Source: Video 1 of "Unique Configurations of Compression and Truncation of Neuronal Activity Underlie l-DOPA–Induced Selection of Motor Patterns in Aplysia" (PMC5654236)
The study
The authors stain isolated buccal ganglia of the sea slug Aplysia californica with the absorbance voltage-sensitive dye RH-155, record many neurons at once together with extracellular nerve activity, and test how two L-DOPA concentrations affect neuronal firing and fictive feeding patterns.

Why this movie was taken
It is part of the validation of the dye recordings. After an opening title card, nine panels (3 x 3) show nine neurons, numbered 2, 8, 15, 22, 28, 30, 33, 36 and 38; the dotted outline is the hand-drawn region of interest (ROI) of each cell. The title card calls it a spike-triggered voltage response. Colour gives the change in light intensity, -dI/I, from -1 (dark blue) to 4 (yellow) x 10^-4; higher values mean more light absorbed, which corresponds to depolarization. Acquired at 2500 frames/s, played at 1/500 speed, with a clock in ms. Images smoothed with a 1-pixel Gaussian filter. Scale bar 100 µm. The treatment of this preparation is not stated.

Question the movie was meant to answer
How does the dye signal change in space and time around a detected action potential, and how does it relate to each ROI?

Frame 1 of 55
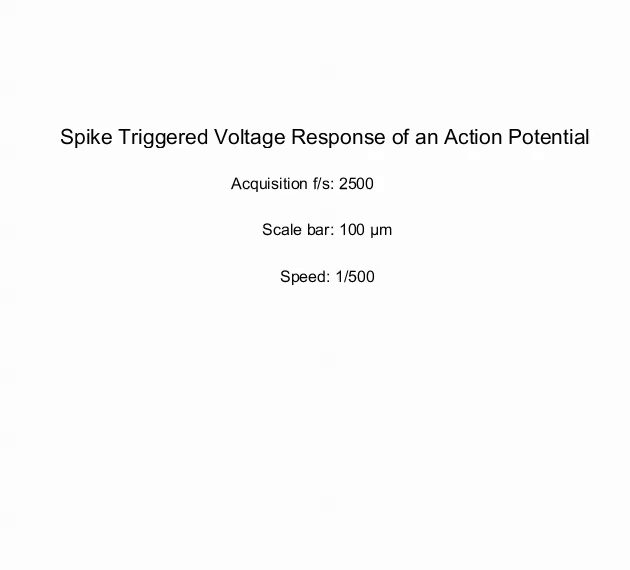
The buccal ganglia of Aplysia hold the central pattern generator for feeding: interneurons, motor neurons and sensory neurons whose bursts protract and retract the radula, the grasping organ, and close it at a phase that separates ingestion from egestion. The isolated ganglia still produce these programs fictively, without muscle. In other Aplysia work, L-DOPA, the precursor of dopamine, elicits such patterns and can bias which one is chosen.

Each neuron fires when inward current through voltage-gated sodium channels, with a calcium contribution in many molluscan somata, depolarizes its membrane; potassium currents then repolarize it. RH-155 sits in the membrane and changes its absorbance with voltage, so -dI/I should rise and fall with the spike. The changes are only parts in ten thousand, so the spike-triggered responses are probably averages over many spikes aligned in time. Sampling every 0.4 ms should resolve a somatic spike lasting several milliseconds. The test is whether depolarization fills the outlined soma and stays there, or also appears in neighbours, through light scatter, overlapping cells, or electrically coupled or co-firing partners.

No neuron is yet in view: this frame is only the title card, so it says nothing about resting or active membrane state.

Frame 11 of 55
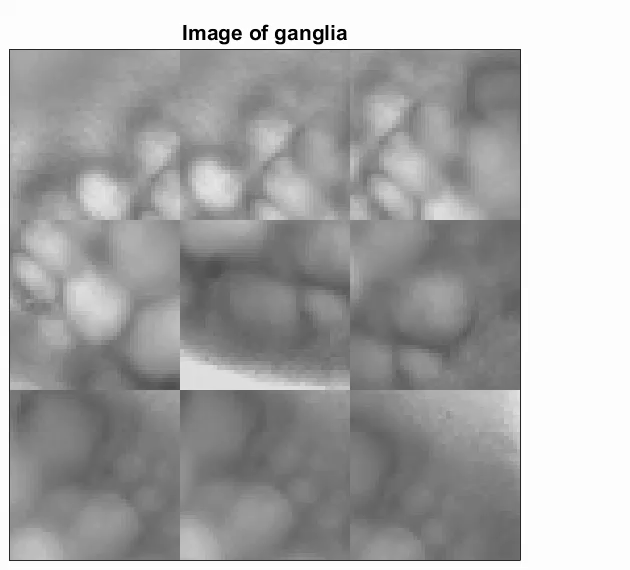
The ganglion is now shown as anatomy, with its neuronal cell bodies packed side by side as rounded profiles separated by narrow dark clefts. In Aplysia, somata form a rind around a central neuropil where synapses are made, and glia wrap each cell, so the clefts are probably glial and membrane boundaries that absorb or refract light. Contrast here is resting transmitted light, so a brighter soma is not a more depolarized one.

The somata differ in size and clarity. Some stand out sharply, while small cells near one edge of the ganglion are faint, perhaps because they are deeper or out of focus. Such cells may give weaker or more blurred spike signals.

Several panels overlap: the same cluster of cells recurs, shifted, across the first three. This gives a useful test, because a response that moves to a different cell when a different neuron's spike is the trigger would argue for single-cell origin. No voltage change is shown yet.

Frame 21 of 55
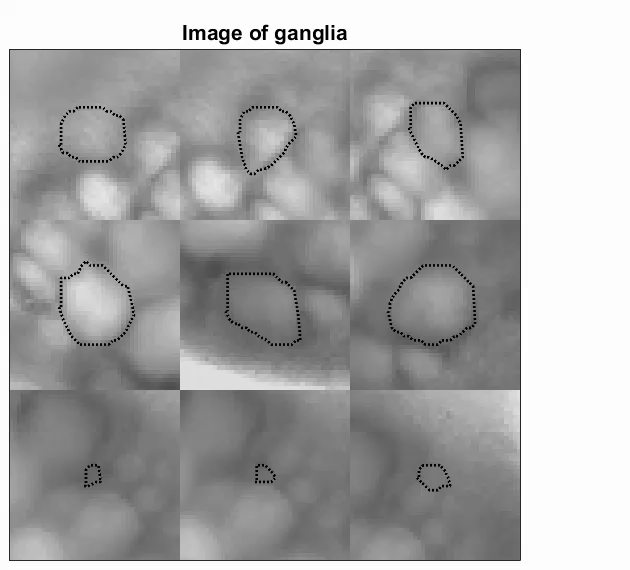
The neurons show no change in activity here: this is still the resting anatomy, now with the nine cells chosen for analysis outlined. The choice spans a wide range of soma sizes, from large, rounded cells to tiny profiles among faint small cells. A larger soma offers more dyed membrane and more pixels to average, so the small neurons will probably give noisier estimates, more easily contaminated by scattered light from bigger neighbours.

Several outlines take in a darker rim around the bright soma, where membrane seen nearly edge-on may carry much of the dye signal. The first neuron has almost no visible border, so its boundary must be confirmed by its voltage response.

The cells come from two neighbourhoods. Neurons 2, 8, 15 and 22 share one cluster. Neurons 28 and 30 share another, about 150 µm apart with a small bright soma between them, and 30's field runs on into that of the small cells 33, 36 and 38. Neurons 33 and 36 lie only about 28 µm apart, roughly one cell diameter, so they are a stringent test of whether depolarization stays within one cell.

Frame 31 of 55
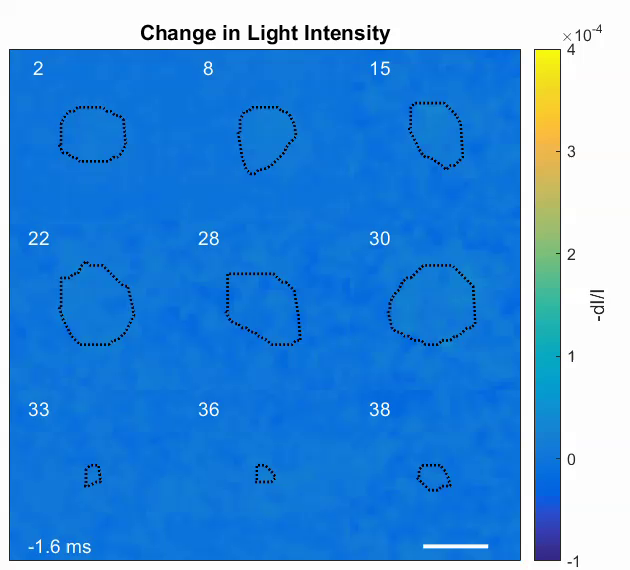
The neurons are close to their pre-spike baseline 1.6 ms before the reference time, presumably the detected spike peak. The dye reports almost no membrane depolarization: -dI/I stays near zero throughout, and the resting anatomy has vanished because each point is compared with its own reference light. The field is strikingly uniform, which suggests that the reference was taken close to this moment; zero would then mean the membrane level just before the spike, not necessarily true rest.

The larger somata 2, 8, 15, 22 and 30 are very slightly above their surroundings, by about 0.1 x 10^-4, with the faint rise roughly filling the outline. Neuron 28 alone among them is flat. This could be the foot of the action potential, as the membrane approaches threshold and sodium channels begin to open, but it barely exceeds the background mottling and needs later frames to confirm it. Small neurons 33, 36 and 38 show nothing clearly distinguishable.

No neighbouring soma lights up beforehand, so there is no sign of a large partner spike consistently leading these cells. Slow synaptic depolarization could still be present but hidden by filtering or baseline subtraction. If these cells do fire, most of their upstroke is still to come.

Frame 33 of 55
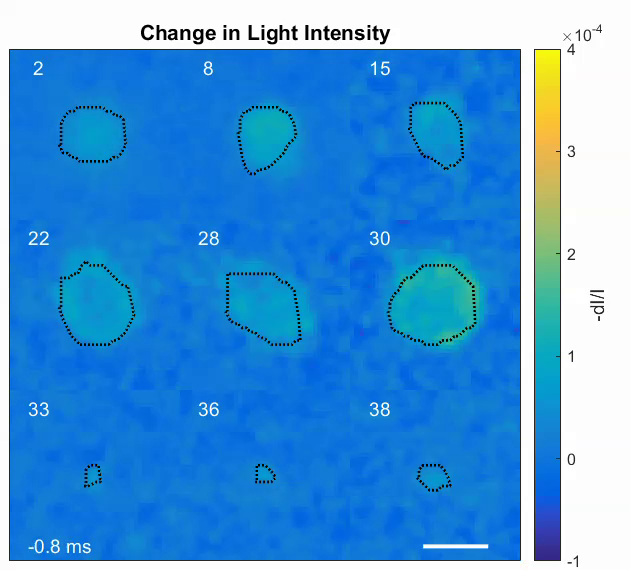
The neurons are now on the upstroke of the action potential: sodium channels (probably with some calcium channels) are driving depolarization faster than potassium current can oppose it. Neurons 8, 22 and 30 show it most plainly at -1.2 ms, but 2 and 15 have started too, which supports the spike foot I suspected. Neuron 28 is the late one: still near baseline at -1.2 ms, it climbs clearly by -0.8 ms, so, if zero is the peak, its upstroke is shorter.

Each soma brightens almost as a whole, with no wave crossing it. That fits a nearly isopotential cell body, although a spike invading from the axon could be too fast to resolve. In neuron 30 the signal is strongest along one margin, near 2 x 10^-4, where more dyed membrane may lie edge-on; this need not mean greater depolarization.

In the overlapping panels, the response follows the chosen neuron and its neighbours stay near baseline, favouring single-cell origin. Slight halos outside 22, 28 and 30 could be scatter or tight outlines. The small neurons 33, 36 and 38 are rising weakly as well, to about 0.5 x 10^-4 by -0.8 ms.

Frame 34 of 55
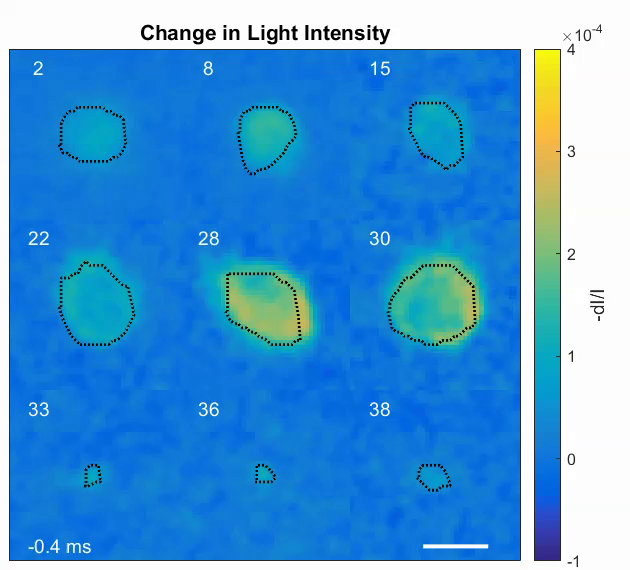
Neuron 28 is now in the steep, regenerative part of its spike: within one 0.4 ms sample its mean signal triples, from about 0.6 to 2 x 10^-4, as expected when sodium channels open together, each recruiting more. The other large neurons started earlier and climb more gradually. Neurons 2 and 15 look dim only because their whole response is small; they are rising alongside 8, 22 and 30. These slower upstrokes could reflect fewer available sodium channels, a larger calcium component, passive spread from an axonal spike, or timing jitter if these are averages. Since dye signal is not calibrated in millivolts, 28's larger response need not mean a bigger spike.

Neurons 28 and 30 respond most along parts of their margins, with weaker patches inside. This strengthens the idea that edge-on membrane carries much of the signal, rather than depolarization travelling inward. Both signals spill past the outlines: in 28 by roughly 20 µm at its brightest end, and also from the opposite, tapering corner, through scatter, tight outlining or a process leaving the soma. Tiny neurons 33 and 36 continue to rise, to about 1 x 10^-4; 38 remains fainter.

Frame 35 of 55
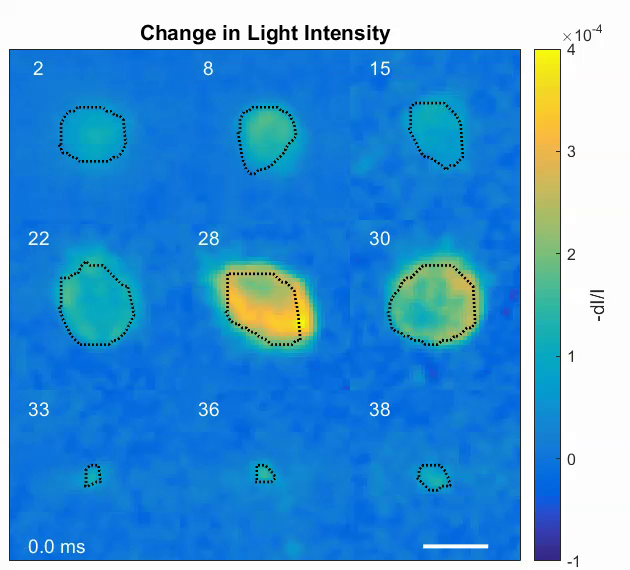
Neurons 28 and 30 are approaching or reaching the top of the action potential at the reference time. Neuron 28 still depolarizes, to over 3 x 10^-4 across much of the soma and close to 4 at one margin, but this step is smaller than the last. Neuron 30 gains only a little, and 2, 8, 15 and 22 creep upward. Such slowing is expected as sodium channels inactivate and potassium channels open until outward current matches inward; only a later fall can confirm the peak.

In neuron 28 the weaker patch and strong margin keep their places while the signal grows, as in a nearly isopotential soma whose dyed membrane is unevenly sampled. Just outside its outline the response nearly matches the strongest inside, so the outline probably cuts off part of the cell, with scatter adding the fainter fringe.

Small neurons 33, 36 and 38 stand well above the mottling, at roughly 1-1.5 x 10^-4, making genuine spikes in these cells more convincing. For the near-touching pair, when 33 is the trigger the position of 36 carries only about a quarter of 33's signal, and the reverse leak is about a fifth. Most of each depolarization therefore belongs to the chosen cell, with some scatter or blur into its neighbour.

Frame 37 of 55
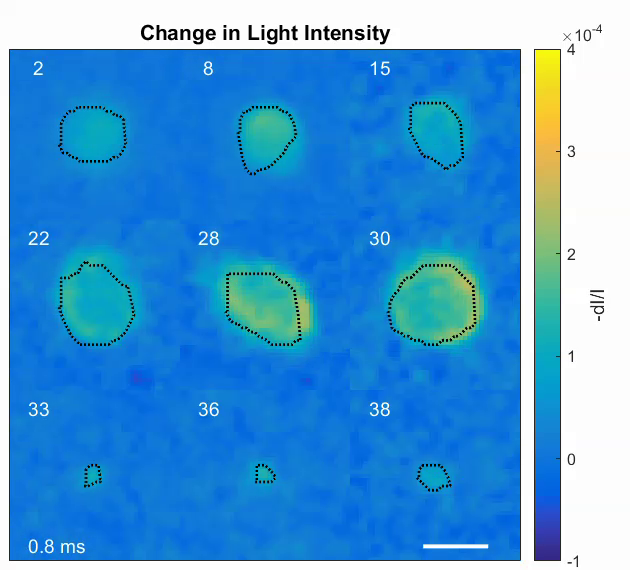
Neuron 28 has passed its peak and is repolarizing. As sodium channels inactivate and potassium channels open, net current turns outward, and its signal falls from over 3 to roughly 2 x 10^-4 in 0.8 ms. The drop is already clear by 0.4 ms, which supports zero as this cell's peak; the fall is slower than the final upstroke.

Neuron 30 holds or gains slightly at 0.4 ms, then eases back, while 2, 8, 15 and 22 stay near plateau. Their spikes are broader, perhaps from longer-lasting calcium current or slower potassium channels, although averaging jitter could also round a peak. Small neurons 33, 36 and 38 begin to fade, but the change is close to the noise.

The fringe outside 28's outline falls along with the interior and its strong margin stays strongest, so the fringe most likely belongs to 28 itself, as uncut cell edge or its scattered light. No neighbour lights up as 28 repolarizes, so there is no sign of a closely following partner spike.

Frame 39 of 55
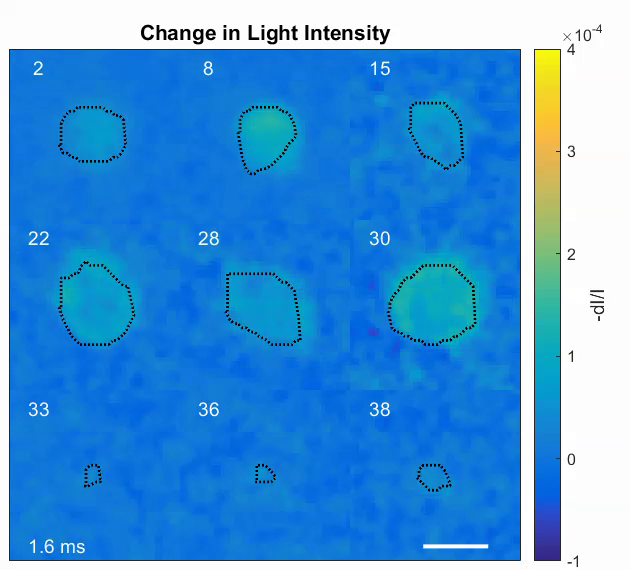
All nine neurons are now repolarizing, at different speeds. Neuron 28 is fastest: its mean signal drops steadily through both samples, from about 1.6 to 0.55 x 10^-4, as outward potassium current restores the membrane. Neuron 30 starts at a similar level but keeps about 1; neuron 8 declines least, 22 slowly, and 2 and 15 fall to roughly 0.5. Neuron 28 had the largest response, yet 30, 8 and 22 now exceed it, so these widths are not set simply by amplitude or a shared dye or camera lag. Measured at half of each cell's own peak, 28's spike lasts about 1.5 ms and the other large cells' about 2.6 ms or more. Different potassium channels or calcium current probably contribute, though jitter could broaden some averages.

Neurons 33, 36 and 38 are close to the mottling but still hold roughly a third of their peaks, so their spikes are probably intermediate, longer than 28's and shorter than those of the other large cells. The fringes of 28 and 30 fade with their somata, again favouring same-cell origin. No soma shows a clear undershoot, so afterhyperpolarization is not yet evident.

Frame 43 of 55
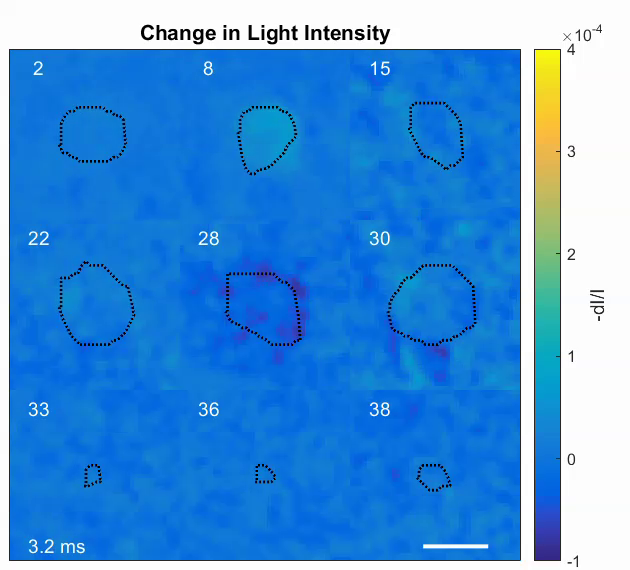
Neuron 28 has repolarized past its starting level and entered an apparent afterhyperpolarization, probably because potassium channels opened by the spike stay open and pull the membrane toward the potassium equilibrium potential. Its signal reaches baseline at about 2-2.4 ms, then by 2.8-3.2 ms turns negative, about -0.3 × 10^-4 on average and deeper in patches. These lie inside the soma and along its margins, including just beyond the outline and in the strip at its tapering corner, where depolarization also appeared. That supports the fringe and strip belonging to this cell. A high-pass filter could also create an undershoot, and would do so later after broader spikes, so its absence in neuron 30 does not rule that out. Related RH-155 recordings from these ganglia were band-pass filtered (PMC8786933); whether this movie was is not stated.

Neuron 8 repolarizes most slowly, still near 0.5 × 10^-4 at 3.2 ms, while 30 and 22 fall close to baseline and 2 and 15 become nearly indistinguishable from it. Spike duration therefore really differs among these averages, probably through potassium or calcium currents, with jitter still possible. Dark spots beside 30 lie along the edges of a small neighbouring soma and recur in the same places, so they are not simply random noise. Neurons 33, 36 and 38 show no clear undershoot.

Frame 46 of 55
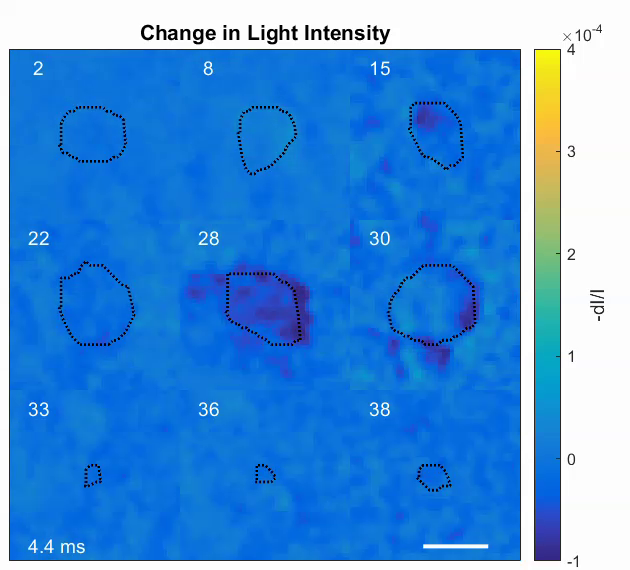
Neuron 28 is sinking deeper into its apparent afterhyperpolarization, as expected if potassium conductance still outweighs inward leak. From 3.2 to 4.4 ms its mean signal falls from about -0.3 to -0.6 × 10^-4 as the negative patches spread through most of the soma. It is strongest at the margin that responded most during the spike, as if the same dyed membrane reports both phases. The continued deepening does not decide between potassium current and filtering, because a high-pass filter can also deepen an undershoot for several milliseconds after a spike.

Neuron 8 nears baseline, at about 0.1-0.2 × 10^-4, completing the broadest spike. Neuron 15 has gone negative, to about -0.3 on average and deepest in one patch from 4.0 ms, and 22 is just slipping below zero, so both may be starting undershoots of their own. Neuron 2 is at baseline. The small cells dip slightly around 4 ms, but within their noise.

Neuron 30 turns negative along the same margin that was strongest during its spike, while its interior stays near zero. One isopotential membrane should not recover so unevenly, so tissue movement, scatter or slow drift may add to any undershoot. The dark spots around the small soma beside it persist and deepen.

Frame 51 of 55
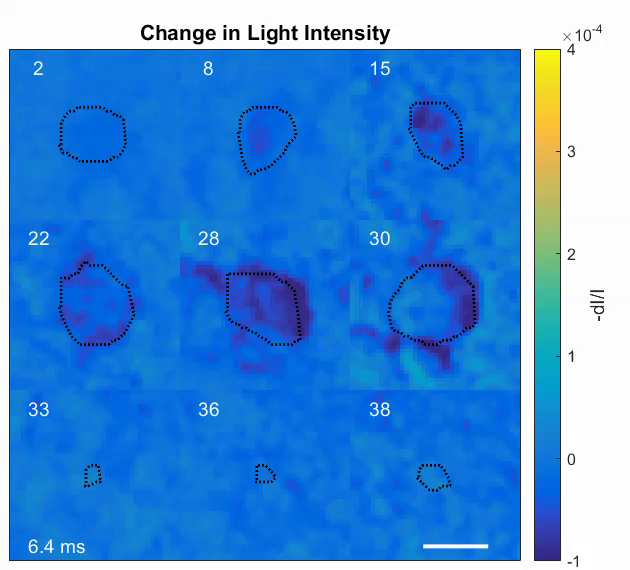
More neurons are slipping below baseline, in roughly the order in which their spikes ended: 28 first, then 15, 22, 2 and lastly 8. Lingering potassium conductance would produce such an afterhyperpolarization, but a high-pass filter would give the same order. Neuron 28 now holds its undershoot near -0.6 × 10^-4, still strongest at the same margin, with no clear recovery by 6.4 ms. Neuron 15's negative patch spreads through more of the soma. Neuron 22 deepens to about -0.4, first at its edge, then in patches inside. Neuron 8, the broadest spike, crosses zero near 4.8 ms and reaches about -0.3 by 6.4 ms. Neuron 2 dips only to about -0.2, but does so across the whole outline while its surroundings stay flat, so this looks like a real undershoot after a small response. The three small cells show no convincing undershoot.

Neuron 30 is harder to read as voltage: its negative margin lengthens while its interior stays near zero, and around the small neighbouring soma negative spots flank a positive streak that has grown steadily since the spike. Opposite signs along borders suggest minute tissue movement or altered light scatter, although activity in that neighbour or slow noise remains possible. The strip leaving 28's corner is different: it depolarized with the soma and is now negative with it, so it is probably part of 28, perhaps a tapering pole or process.

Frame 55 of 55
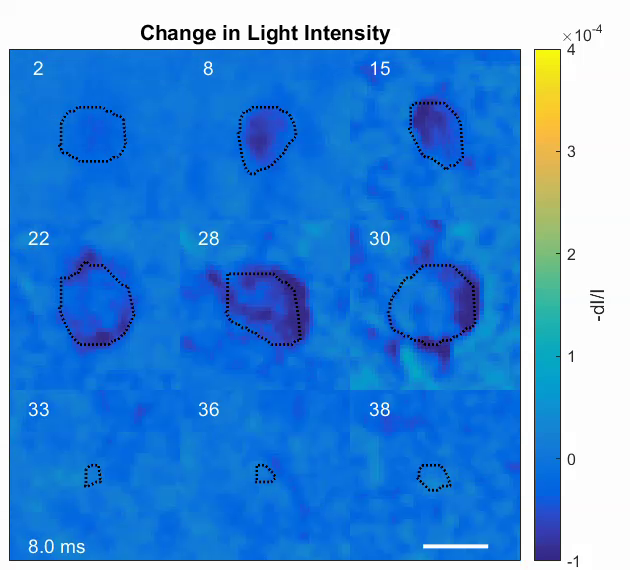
Neuron 8's apparent afterhyperpolarization, the last clear one to begin, now deepens to about -0.5 × 10^-4 on average and is strongest on one side of the soma, inside the outline. Neuron 15's undershoot fills most of its soma, near -0.6. Neuron 22's levels off near -0.45, strongest at its margins, and 28 stays near -0.6. Neuron 2 sinks a little further, to almost -0.3, and its dip is spread much as its spike was, which makes it the undershoot that most resembles pure voltage. The three small cells still show none.

Lingering potassium conductance, perhaps calcium-activated where calcium entered, probably contributes. Such currents space spikes within bursts in many neurons. Zero here is probably the level just before each spike, so if a cell was already depolarized by synaptic drive, falling below zero need not mean falling below rest. No cell clearly recovers by 8 ms, so the duration is unknown.

Neuron 30's mixed-sign borders persist, and the one-sided patches in 8 and 15 also partly follow light-dark edges in the resting anatomy, as a tissue shift of a few nanometres would produce. Deformations of up to about 3 nm accompany action potentials in cultured spiking cells (PMC6290013). Overall, each depolarization belonged mainly to the outlined soma, though 28's outline misses part of the signal; the slower undershoot is less securely pure voltage.

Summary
Buccal neurons drive feeding patterns with action potentials. Inward sodium current, probably with some calcium, depolarizes the soma, and potassium current repolarizes it. RH-155 in the membrane reports this as a rise and fall in -dI/I. At -1.6 ms all nine neurons were near baseline. By -1.2 ms the large neurons 2, 8, 15, 22 and 30 were rising, while 28 rose steeply from -0.8 ms and peaked at 0 ms above 3 x 10^-4; the other large cells peaked about one sample later. Each larger soma brightened almost as a whole, with no visible wave. Neurons 33, 36 and 38 rose from about -0.8 ms to 1-1.5 x 10^-4 and still held a third of that at 1.6 ms. At half height 28's spike lasted about 1.5 ms, the small cells' about 2 ms and the other large cells' 2.6-3.7 ms, longest in 8. Neuron 28 fell below its starting level at about 2.3 ms, 15 at 3.3, 22 at 3.7, 2 at 4.0 and 8 at 4.8 ms. These negative phases suggest afterhyperpolarizations, none clearly recovering by 8 ms.

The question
The movie answers this clearly for where the depolarization occurs and partly for what follows. Depolarization rises and falls within milliseconds and centres on the outlined soma (frames 33-39, best at frame 35). In overlapping panels it follows the chosen neuron while neighbours stay near baseline; even for the near-touching pair 33 and 36 only about a fifth to a quarter appears at the other cell. The match with the ROIs is imperfect: 28's signal extends roughly 20-25 µm past its outline at its brightest end and at the opposite corner, and the other large cells have weaker fringes. The fringes of 28 and 30 rise and fall with their somata, so they probably belong to the same cells, by tight outlining, scatter or a process. The late negative phase (frames 43-55) is less secure, especially around 30, and the three small cells are noisy.

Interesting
1. Spike duration differs between neurons: 28 is brief and 8 broad. This could reflect different potassium or calcium currents and might affect transmitter release. I am fairly sure of the difference, but not the cause, because jitter can broaden averages. Intracellular recording during imaging, then potassium- or calcium-channel blockers, would test it.

2. The negative phase does not always map like the spike. In 2 it does, small but across the whole soma. In 8 and 15 it lies toward one side, in 22 mainly at the margins and in 30 along one margin, partly following light-dark edges in the anatomy. A shift of a few nanometres could do this, and high-pass filtering, or a reference level taken just before the spike, could also yield negative values. I am moderately sure of the mismatch. Imaging at a wavelength the dye does not absorb, with an electrode in the cell, would separate them.

3. No neighbouring soma visibly spikes with the trigger cell, suggesting little tightly locked firing here. Later work on these ganglia also found spikes uncorrelated at the millisecond scale, although electrical coupling is common in the feeding circuit (PMC8786933). I am only moderately sure, because averaging hides variable delays and small coupling potentials. Cross-correlation of all recorded neurons and paired current injection would test this.

